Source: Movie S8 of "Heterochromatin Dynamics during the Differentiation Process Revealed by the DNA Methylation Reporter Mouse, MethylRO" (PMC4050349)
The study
The authors made a knock-in mouse (MethylRO) that expresses a red methyl-CpG-binding probe from the ROSA26 locus, and use it to follow methylated DNA and heterochromatin in living embryos, stem cells and tissues.

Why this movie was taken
It belongs to live imaging of embryonic stem cell derivation. Morula-stage MethylRO embryos were placed on feeder cells in conventional derivation medium and imaged every 30 min for up to 7 days. This movie follows a trophectodermal cell as it differentiates into a trophoblast giant cell. Panels: left, DIC (transmitted light); middle, MBD (mCherry-MBD-NLS, a nuclear probe that binds methylated DNA and marks heterochromatin), in grey; right, merge, probe in red. An arrow in the MBD panel presumably marks the followed cell. The printed clock runs from 00:00 to 001:09:00, read as day:hour:minute (33 h, 67 frames). It may not start at plating. No scale is given.

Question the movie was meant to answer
What, if anything, happens over time to the followed cell's nucleus, in its size, its probe signal and pattern, and whether it divides?

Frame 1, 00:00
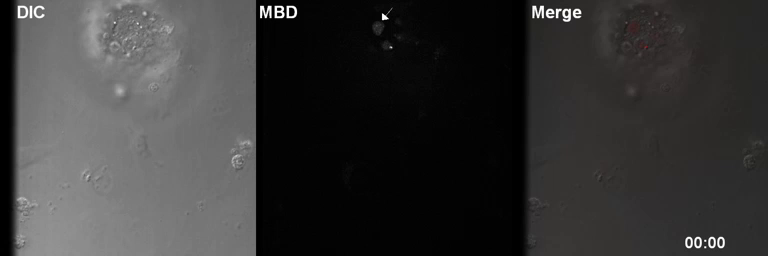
A mouse embryo has attached to its feeder layer and is probably starting to spread: in DIC it is a compact, granular mass with a thinner skirt of material to one side. At this stage the inner cell mass can give rise to embryonic stem cells, while the surrounding trophectoderm attaches and flattens outward. In other work, trophectoderm cells that lose contact with the inner cell mass and its FGF4 signal leave the mitotic cycle and become trophoblast giant cells. They copy their DNA repeatedly without dividing (endoreduplication), so the nucleus enlarges and ploidy climbs. In the uterus, such cells invade the lining and secrete hormones.

The mCherry-MBD-NLS probe enters nuclei and binds methylated CpGs, concentrating where these are dense, as in the satellite repeats of mouse pericentromeric heterochromatin. It can therefore report nuclear size, heterochromatin layout and any mitosis, though its brightness also depends on probe expression and focus.

At the start, the arrowed nucleus lies within the embryo mass and is modest in size, with dim, fairly even probe and no resolvable foci. A smaller neighbouring signal holds one bright spot, either a condensed nucleus or a chromocentre. The feeders, which should lack the transgene, are nearly dark; the faint patch among them is probably autofluorescence. Nothing yet shows that the followed cell has become a giant cell.

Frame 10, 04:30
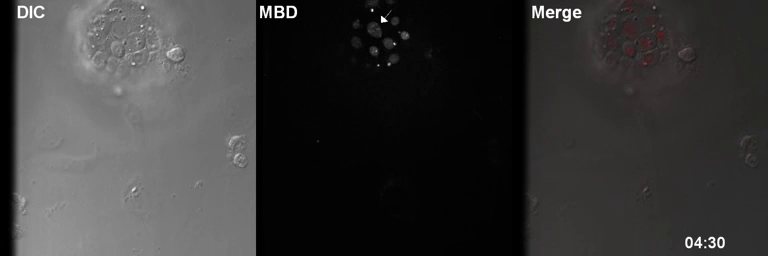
The embryo is probably settling and flattening onto its substrate, bringing more cells into one plane. About ten probe-positive nuclei are now visible where there were two or three, most of them by 01:30, and cell outlines sharpen in DIC. That is too fast for division, so refocusing or settling explains it better.

The followed cell stays in interphase while its nucleus broadens: projected area rises by about 45%, mostly between 02:00 and 03:30, with little change in mean probe brightness. A small nucleus beside it widens by only about 15–20%, so the changing focus probably explains part of this growth but not obviously all of it. Nuclear swelling, flattening or early endoreduplication could each fit, and DNA content is not measured. The nucleus remains single, with no condensed chromosomes or daughter pair. Small, intense probe spots among the nuclei are probably condensed chromatin, perhaps from dying cells or polar bodies.

Beside the embryo, a thin sheet collapses into a granular mass by 01:30 and rounds up by 03:00. It shows no clear probe-positive nucleus, so it is probably a retracting or dying feeder, and the "skirt" I attributed to embryo spreading may have been partly feeder.

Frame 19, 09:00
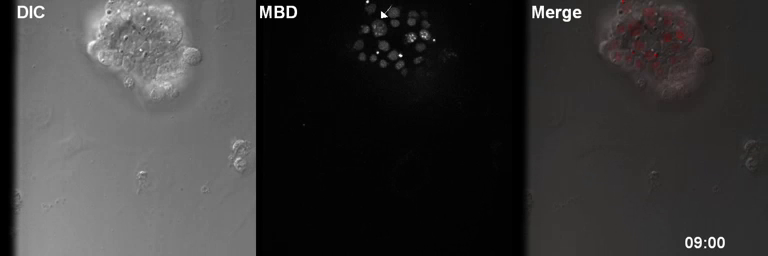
The followed cell remains in interphase while its heterochromatin becomes easier to resolve. Its single nucleus, already larger than most neighbours, shows several probe foci by 06:00 and keeps them to 09:00, probably clusters of pericentromeric satellite DNA (chromocentres). It has enlarged by only about a tenth since 04:30 and shows no condensed chromosomes or daughter pair, so it fits a cell leaving the mitotic cycle without proving endoreduplication.

Nearby, two adjacent nuclei with strong foci are visible by 06:00 and persist, but they are probably not daughters. The first is compact and bright at 05:00, then widens and resolves its foci without splitting. The second is already a separate, faint profile at 05:30, before it brightens. That order fits two nuclei coming into the focal plane in turn better than a division.

Roughly twenty nuclei are now visible, many appearing after 08:00 as the DIC view also changes, which again points to settling or refocusing more than proliferation. Beside the embryo, the granular cell mass joins its margin and a thin feeder-like process fades, perhaps because the feeder retracts or is displaced. Part of the apparently wider outline is therefore probably not embryonic spreading.

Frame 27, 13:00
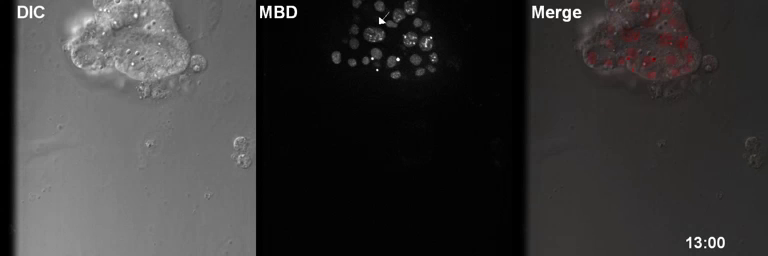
The embryo's outer cells are reorganising into a smooth-edged, cohesive outgrowth, as expected of trophectoderm spreading on its substrate. At 09:00 the near margin was a row of separate rounded cells. From 11:00 to 12:30 a continuous curved border replaces much of it and individual outlines fade, probably because the cells flatten and tighten their junctions. Fluid swelling under the layer, or a focal shift, could contribute. Probe-positive nuclei also move outward and further apart, which supports real spreading better than the earlier notes could.

The followed cell stays in interphase with one nucleus, now oval and holding distinct chromocentre-like foci that stand out most around 10:30–11:30. Its projected area grows by about a quarter from 09:00 to 13:00 and is now nearly twice that at 00:00, whereas a small nucleus beside it hardly changes in size over these hours. Growth is therefore under way, but flattening could supply it, so endoreduplication remains unproven. The neighbouring pair with strong foci also persists, with no mitosis seen.

Outside the new border, the granular mass breaks into fragments by 12:30. It still lacks a clear probe-positive nucleus, which fits a dying feeder rather than embryonic outgrowth.

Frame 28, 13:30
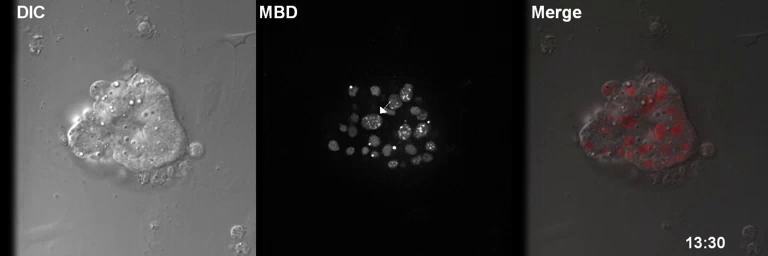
The embryo and the followed cell barely changed in this half hour. The embryo, the fragments beside it and isolated cells elsewhere all shift together by about the same amount, so the field was re-centred and the embryo did not migrate. Nuclei that come into view at the previously cropped side are therefore not evidence of proliferation.

With the whole embryo visible, the outgrowth proves uneven. Much of its margin is a smooth, continuous edge, as expected of cohesive, spreading trophectoderm, while one side still carries bulging, rounded cells. Those cells have probably not yet flattened, though blebbing or extrusion is possible. The border described at 13:00 is thus only part of the outline.

The followed cell stays in interphase: its single oval nucleus keeps its chromocentre-like foci and about the same size, with no condensed chromosomes. The neighbouring strong-foci pair also persists. Any endoreduplication would take hours, so this interval neither supports nor excludes it.

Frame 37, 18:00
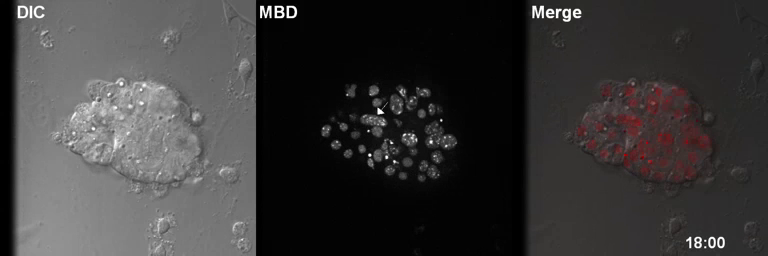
The followed trophectoderm cell is changing shape rather than dividing. Its single nucleus stretches steadily from a broad oval at 13:30 to a longer, narrower one by 18:00. The gain in length, about a third, is matched by the loss in width, so projected area barely changes and the earlier nuclear growth has paused. Tension from cell spreading or crowding by neighbours probably deforms it, though rotation could contribute. Its several chromocentre-like foci persist, with no condensed chromosomes.

The embryo keeps spreading: its outline widens and nuclei move further apart, especially on the side away from the bulging cells, where the smooth edge becomes scalloped as individual cells push outward. A few neighbours there now have nuclei as large as the followed one with strong foci, so it is not uniquely enlarged. More nuclei are visible, but focus and flattening may account for much of that. From 16:00, small, intense probe fragments cluster near the embryo's lower middle, probably apoptotic chromatin, although an uncaught mitosis cannot be excluded.

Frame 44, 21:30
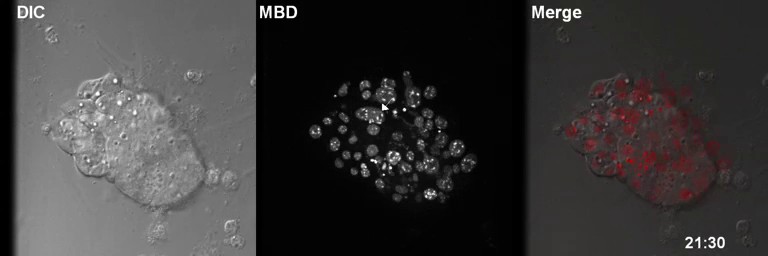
The followed trophectoderm cell's nucleus resumes enlarging after its pause. From 18:00 to 20:00 its single elongated nucleus widens without shortening, so its projected area grows by perhaps a third, and it gains a little more to reach about half as much again by 21:30. The small nucleus just beneath it stays the same size, so a general change of focus does not explain the growth. Its many chromocentre-like foci persist and no mitosis appears. This fits endoreduplication, although flattening could also widen the nucleus and DNA content is not measured.

Several outer neighbours have similarly large, focus-rich nuclei and move outward. Some now lie beyond the smooth DIC border, so that border, which I read as the spreading edge, is probably a raised mass with thin, flattened trophoblast extending past it.

Near the followed cell, a thin probe-positive arc appears by 19:00, curls into a bright partial ring by 20:30–21:00 and fades by 21:30. It could be a nucleus squeezed around a vacuole or engulfed body, or chromatin stretched from a dying cell. Lower in the embryo, bright chromatin clumps multiply and scatter by 21:30, strengthening the case for apoptosis there.

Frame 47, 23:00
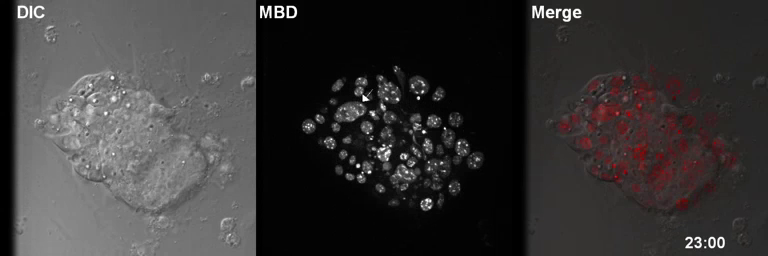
The followed trophectoderm cell's nucleus enlarges again, now faster: it both lengthens and widens, adding about 30% to its projected area, nearly all of it between 21:30 and 22:30. It stays single, with no mitotic figure, so the trend fits a differentiating giant cell. Growth this fast probably includes flattening, because a mammalian S phase usually takes several hours. Its foci become smaller, more numerous and evenly spread, with less contrast against the nucleoplasm, as if chromocentres were dispersing. Large neighbours keep sharp foci over the same frames, so a shift of focal plane is a weaker explanation. The nucleus also turns and moves outward.

The neighbour just inward changes from a two-lobed profile to one large oval, probably a deformed nucleus relaxing or two overlapping nuclei separating. Other broad, focus-rich nuclei appear deeper in the embryo, so enlargement is not confined to the followed cell.

In DIC, the bulging cells merge into a smoother margin while the opposite border becomes ragged, suggesting continued flattening. Bright clumps and stretched chromatin strands persist between intact nuclei, probably from dying cells.

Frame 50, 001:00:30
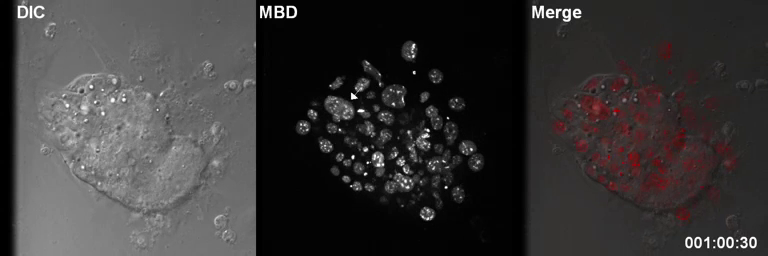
The followed trophectoderm cell's nucleus is being deformed rather than steadily enlarged. Its oval profile becomes wedge-shaped by 23:30 and irregularly lobed at 00:00, then returns to a smooth oval at 00:30, tilted the other way. Projected area changes little, so the rapid growth before 23:00 has paused. Moving neighbours or shifting cytoskeletal tension probably reshape it, although overlapping nuclei may add to the lobes. Its many small foci persist without condensed chromosomes, so it has not divided. The compact, intense body beside it is probably pyknotic chromatin.

The large inward neighbour parts from an elongated nucleus that had appeared as its lobe. Neither shows mitotic condensation, so these were probably two overlapping nuclei. The larger then develops a deepening notch with a probe-bright rim, which fits a vacuole or engulfed body pressing into it.

A round, focus-rich outer nucleus travels well beyond the DIC border, supporting thin trophoblast outgrowth. In DIC, a cleft increasingly sets off a domed lobe, so the embryo is spreading unevenly.

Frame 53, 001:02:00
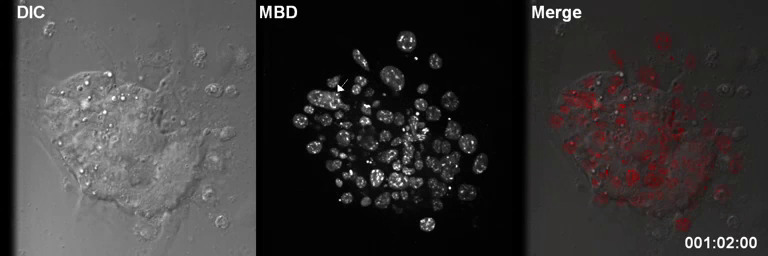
The followed trophectoderm cell's nucleus is being stretched and pushed outward, still without dividing. Its smooth oval becomes irregular at 01:00, then draws out into a longer, narrower shape by 01:30 and keeps it to 02:00. Because width falls as length rises, its projected area barely grows, extending the pause in enlargement. Its foci persist, and at the inward end some form a small bright ring from 01:30, perhaps heterochromatin around a nucleolus or a fold in the envelope. Small nuclei apparently overlap or press on that end, so the lobes there are probably not budding or fragmentation.

The large neighbour's notch is gone by 01:00 and its nucleus becomes a smoother oval, so the indentation was transient, and I put too much weight on an engulfed body. Between these two cells, one elongated profile resolves into two small, focus-bearing nuclei. Two small nuclei were already separate there until 23:00, so they had only overlapped and no division is needed to explain them.

In DIC, the domed lobe loses its sharp border by 02:00, probably through flattening or fluid loss, though focus may contribute.

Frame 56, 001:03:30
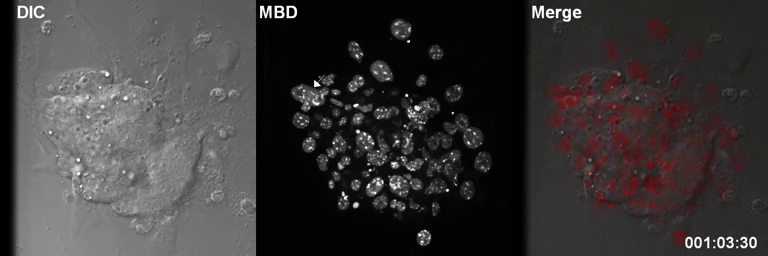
The followed trophectoderm cell keeps moving outward without dividing, and its nucleus now lies across or just beyond the raised DIC border, where thin trophoblast probably extends. Its long oval shifts outward from 03:00 and becomes broader and lobed at the inward end by 03:30. Small nuclei press on or overlap that end, so the larger outline is not clear growth. Just inward, a rod-shaped nucleus separates from what had looked like a tail, confirming that some apparent lobes belong to neighbours.

The ring of foci persists and thickens into a bright curved band, making a brief focal artefact unlikely. It could be heterochromatin around a nucleolus, an envelope fold or an overlapping nucleus. Other foci remain resolved, with no mitotic figure.

Isolated outer nuclei move further out on opposite sides of the embryo, so the trophoblast is genuinely spreading rather than the field shifting. The large neighbour's nucleus rounds toward a teardrop and its chromocentre-like foci sharpen, partly perhaps through focus, without enlarging.

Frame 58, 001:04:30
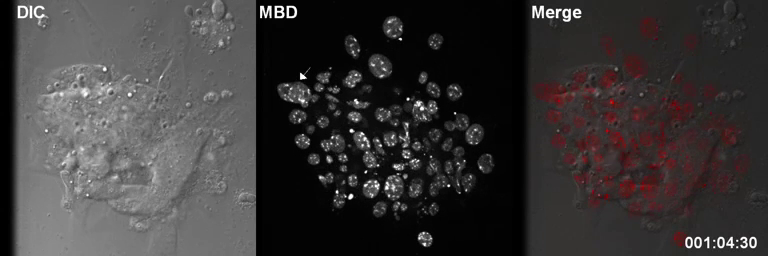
The followed trophectoderm cell moves further outward, and its nucleus regains a smooth contour, apparently as it slides clear of smaller neighbours. The lobed inward end becomes a clean oval by 04:00 and a broader egg shape by 04:30, with one small nucleus still against it. Most of those lobes were therefore overlaps. The closed bright ring opens into separate bright streaks on either side of a dark patch at the inward end. They stay as the small nuclei move off, so at least part of the ring was probably the cell's own heterochromatin, perhaps beside a nucleolus. The nucleus is one of the largest present, single and without mitotic condensation, but gains little projected area. Its foci stand out more sharply against the nucleoplasm, and its dark, probe-poor patches may be nucleoli.

An outer trophoblast neighbour's nucleus broadens and rounds, so enlargement continues elsewhere, though flattening could contribute. Deep in the embryo, one irregular nucleus is drawn into bright branching strands, probably chromatin stretched by dying or squeezed cells.

In DIC, a sharp-edged hollow opens and widens within the embryo, perhaps from tissue retraction or a collapsing cavity. Outside it, a blebbing, probe-negative mass appears by 04:00, probably a dying feeder.

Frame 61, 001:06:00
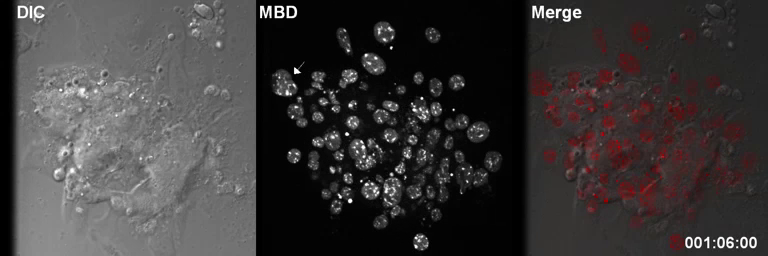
The followed trophectoderm cell keeps moving outward, and its nucleus turns and becomes more compact instead of growing. From a long egg shape it becomes a shorter, slightly wider oval by 05:30, with nearly the same projected area. By 06:00 its outer flank has reached the edge of the imaged field and is cut off, so its shorter form then is not real shrinkage and its area can no longer be judged. Its foci persist, with no mitotic condensation, and at the inward end some enclose a dark, probe-poor patch by 06:00. The inward side is notched at 06:00. The small nucleus that lay against it is separate by 05:30, so the notch is probably a real indentation rather than an overlap. An outer neighbour's nucleus narrows to a tapered tail, perhaps stretched by migration or squeezing.

Deep in the embryo, the branching chromatin strands give way to scattered specks by 05:30–06:00, and an elongated nucleus beside them also becomes finely speckled. This supports death with nuclear fragmentation over mere squeezing.

In DIC, the domed margin becomes granular and ragged at 06:00, and a bright ridge crosses the hollow from 05:30, probably as the raised mass slumps or retracts. Spindle-shaped, apparently probe-negative material at the margin rounds up, probably feeder.

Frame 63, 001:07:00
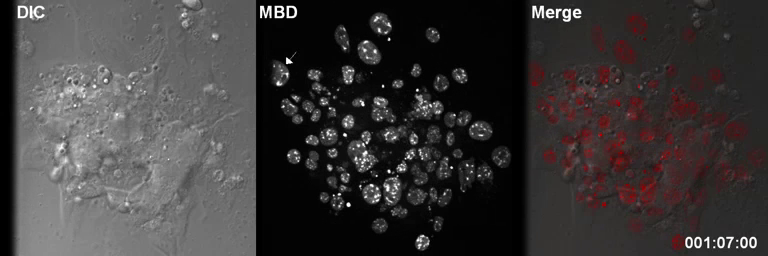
The followed trophectoderm cell carries its nucleus further into the edge of the imaged field, still single and in interphase. The inward notch is gone by 06:30, leaving a smooth contour on the visible side, so if it was a real indentation, as I suggested, it was a brief one. The field edge cuts off more of the nucleus by 07:00, so its apparent narrowing is not shrinkage. Its foci persist, and some align into a bright curved band on the inward side, beside the dark patch seen at 06:00, perhaps heterochromatin against the envelope or a nucleolus.

Large, focus-rich nuclei on other sides also shift outward, so the trophoblast is still spreading rather than the field drifting.

Between small nuclei inward of the followed cell, an irregular chromatin clump is drawn into a thin curved strand at 06:30, which gives way to scattered specks by 07:00. This again fits a dying cell whose chromatin is stretched and fragmented, perhaps by moving neighbours. The specks beside the large deep nucleus also thin out, perhaps through clearance or loss of focus.

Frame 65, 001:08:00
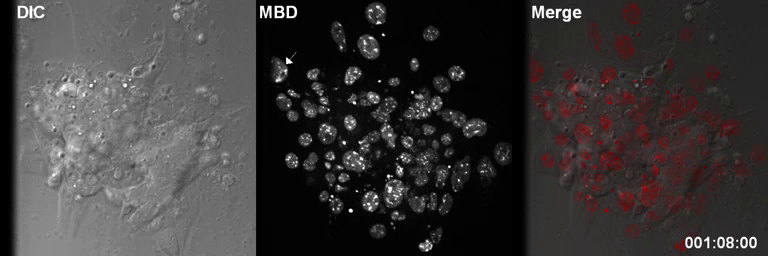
The followed trophectoderm cell stays in interphase at the field edge, its nucleus still clipped, so its size cannot be judged. The bright band on its inward side curves into a small partial ring around a probe-poor centre by 07:30 and keeps that form at 08:00. No other nucleus touches it there, so this is probably its own chromatin: heterochromatin around a nucleolus, or an envelope fold.

Deep in the embryo, a two-part profile, one half smooth and the other densely speckled, becomes a single rounded nucleus by 07:30 and an oval with clear foci by 08:00. That fits two nuclei sliding over each other, or one deformed nucleus relaxing, and cautions against my reading fine speckling as death. The large nucleus near the lower margin broadens slightly as its foci form curved streaks, but flattening or rotation could explain both.

In DIC, the ridge across the hollow fades by 08:00, probably as tissue continues to settle, though focus may contribute.

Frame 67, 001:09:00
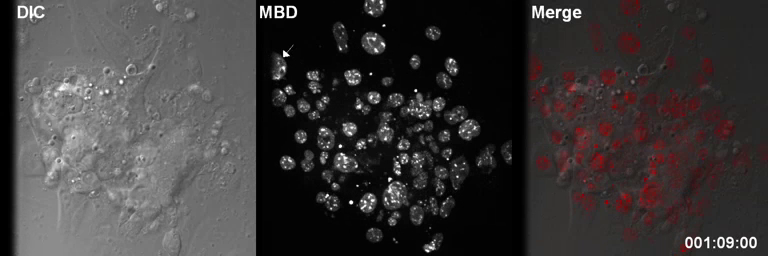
The followed trophectoderm cell ends the movie still in interphase, and the field edge cuts off more of its nucleus as it moves outward. The bright curve on its inward side persists but looks less like a closed ring by 09:00. At the opposite margin, another large nucleus also becomes clipped by 09:00, so the trophoblast is still spreading both ways.

Deep in the embryo, a two-part profile separates into two focus-bearing nuclei. The densely speckled mass beside it loses its tail by 09:00 as a small nucleus appears at that end. Both probably reflect overlapping nuclei sliding apart. In an outer neighbour, the internal curved streaks resolve into discrete foci by 08:30, through rotation or chromatin rearrangement.

Across 33 hours, the followed nucleus enlarged in steps, to about twice its starting area by 13:30 and, after a pause, to about four times by 001:00:30. Its foci became more numerous; their contrast fell around 23:00 but had recovered by 001:04:30. No division was seen. That fits differentiation into an endoreduplicating giant cell, but flattening contributes to area and ploidy was not measured.

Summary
After a mouse embryo attaches, its trophectoderm flattens outward, and cells leaving the mitotic cycle can become giant cells by copying DNA without dividing. MBD probe bound to methylated DNA shows how their nuclei and heterochromatin change. Until 13:30, the embryo settled into a cohesive, smooth-edged mass, while the followed cell's single nucleus reached about twice its starting area and gained several chromocentre-like foci. By 18:00 that nucleus had elongated without gaining area. It then enlarged again, by about half by 21:30 and a further 30% by 23:00, as its foci became finer, more numerous and less contrasted. Later, it mostly changed shape, becoming lobed, stretched and briefly notched while moving outward; some lobes were overlapping neighbours, and foci contrast recovered by 001:04:30. From about 001:06:00 the field edge clipped it. Meanwhile, nuclei spread beyond the raised DIC border, supporting thin trophoblast outgrowth, and visible nuclei rose from about thirty-five at 13:30 to roughly a hundred, through some mix of proliferation and flattening into view. Deep in the embryo, bright chromatin clumps and strands suggested cell death, and the raised mass became uneven and ragged.

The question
The movie answers most of it. The followed nucleus enlarges in steps to about four times its starting projected area by 001:00:30 and slightly more by 001:05:00, while a small neighbour tracked to 21:30 changes little, so focus alone cannot explain it. Frames at 00:00, 13:30 and 001:00:30 show this best. It does not visibly divide: in a companion movie of cleaving embryos, mitosis empties the probe-filled nucleus and leaves two small bright daughters, and the followed nucleus never does this in half-hourly frames. Its mean probe brightness more than doubles, but neighbours brighten too, so expression or focus may be responsible. Its foci persist and grow in number, with contrast that falls and recovers. In cultured trophoblast stem cells, histone-GFP foci likewise increase as giant-cell nuclei expand (PMC5895725). The outcome fits a differentiating, endoreduplicating trophoblast giant cell, but flattening could add area and neither ploidy nor lineage markers were tested. Final size cannot be judged.

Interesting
First, the followed cell's foci lose contrast around 22:30–001:00:30, as its nucleus grows, and regain it by 001:04:30, while large neighbours keep sharp foci. The swing could mark heterochromatin loosening in one stage of an endocycle. The swing is measured and fairly certain, its meaning speculative. Z-stacks with a PCNA reporter, followed by DNA quantification and satellite FISH of the same cells, would test it.

Second, chromatin clumps and strands between intact nuclei gave way to specks, notably from 001:04:30 to 001:06:00. Apoptosis during outgrowth is likely, but overlapping nuclei mimic some of these shapes. A live caspase reporter and caspase inhibition could distinguish them and show whether death shapes outgrowth.

Third, large nuclei deform and recover within about an hour, including transient notches. Soft nuclei, perhaps with low lamin A/C, could help trophoblast squeeze past neighbours. Deformation is fairly certain, the mechanism a guess. Faster 3D imaging with a membrane marker, lamin staining and actomyosin inhibition would test it.

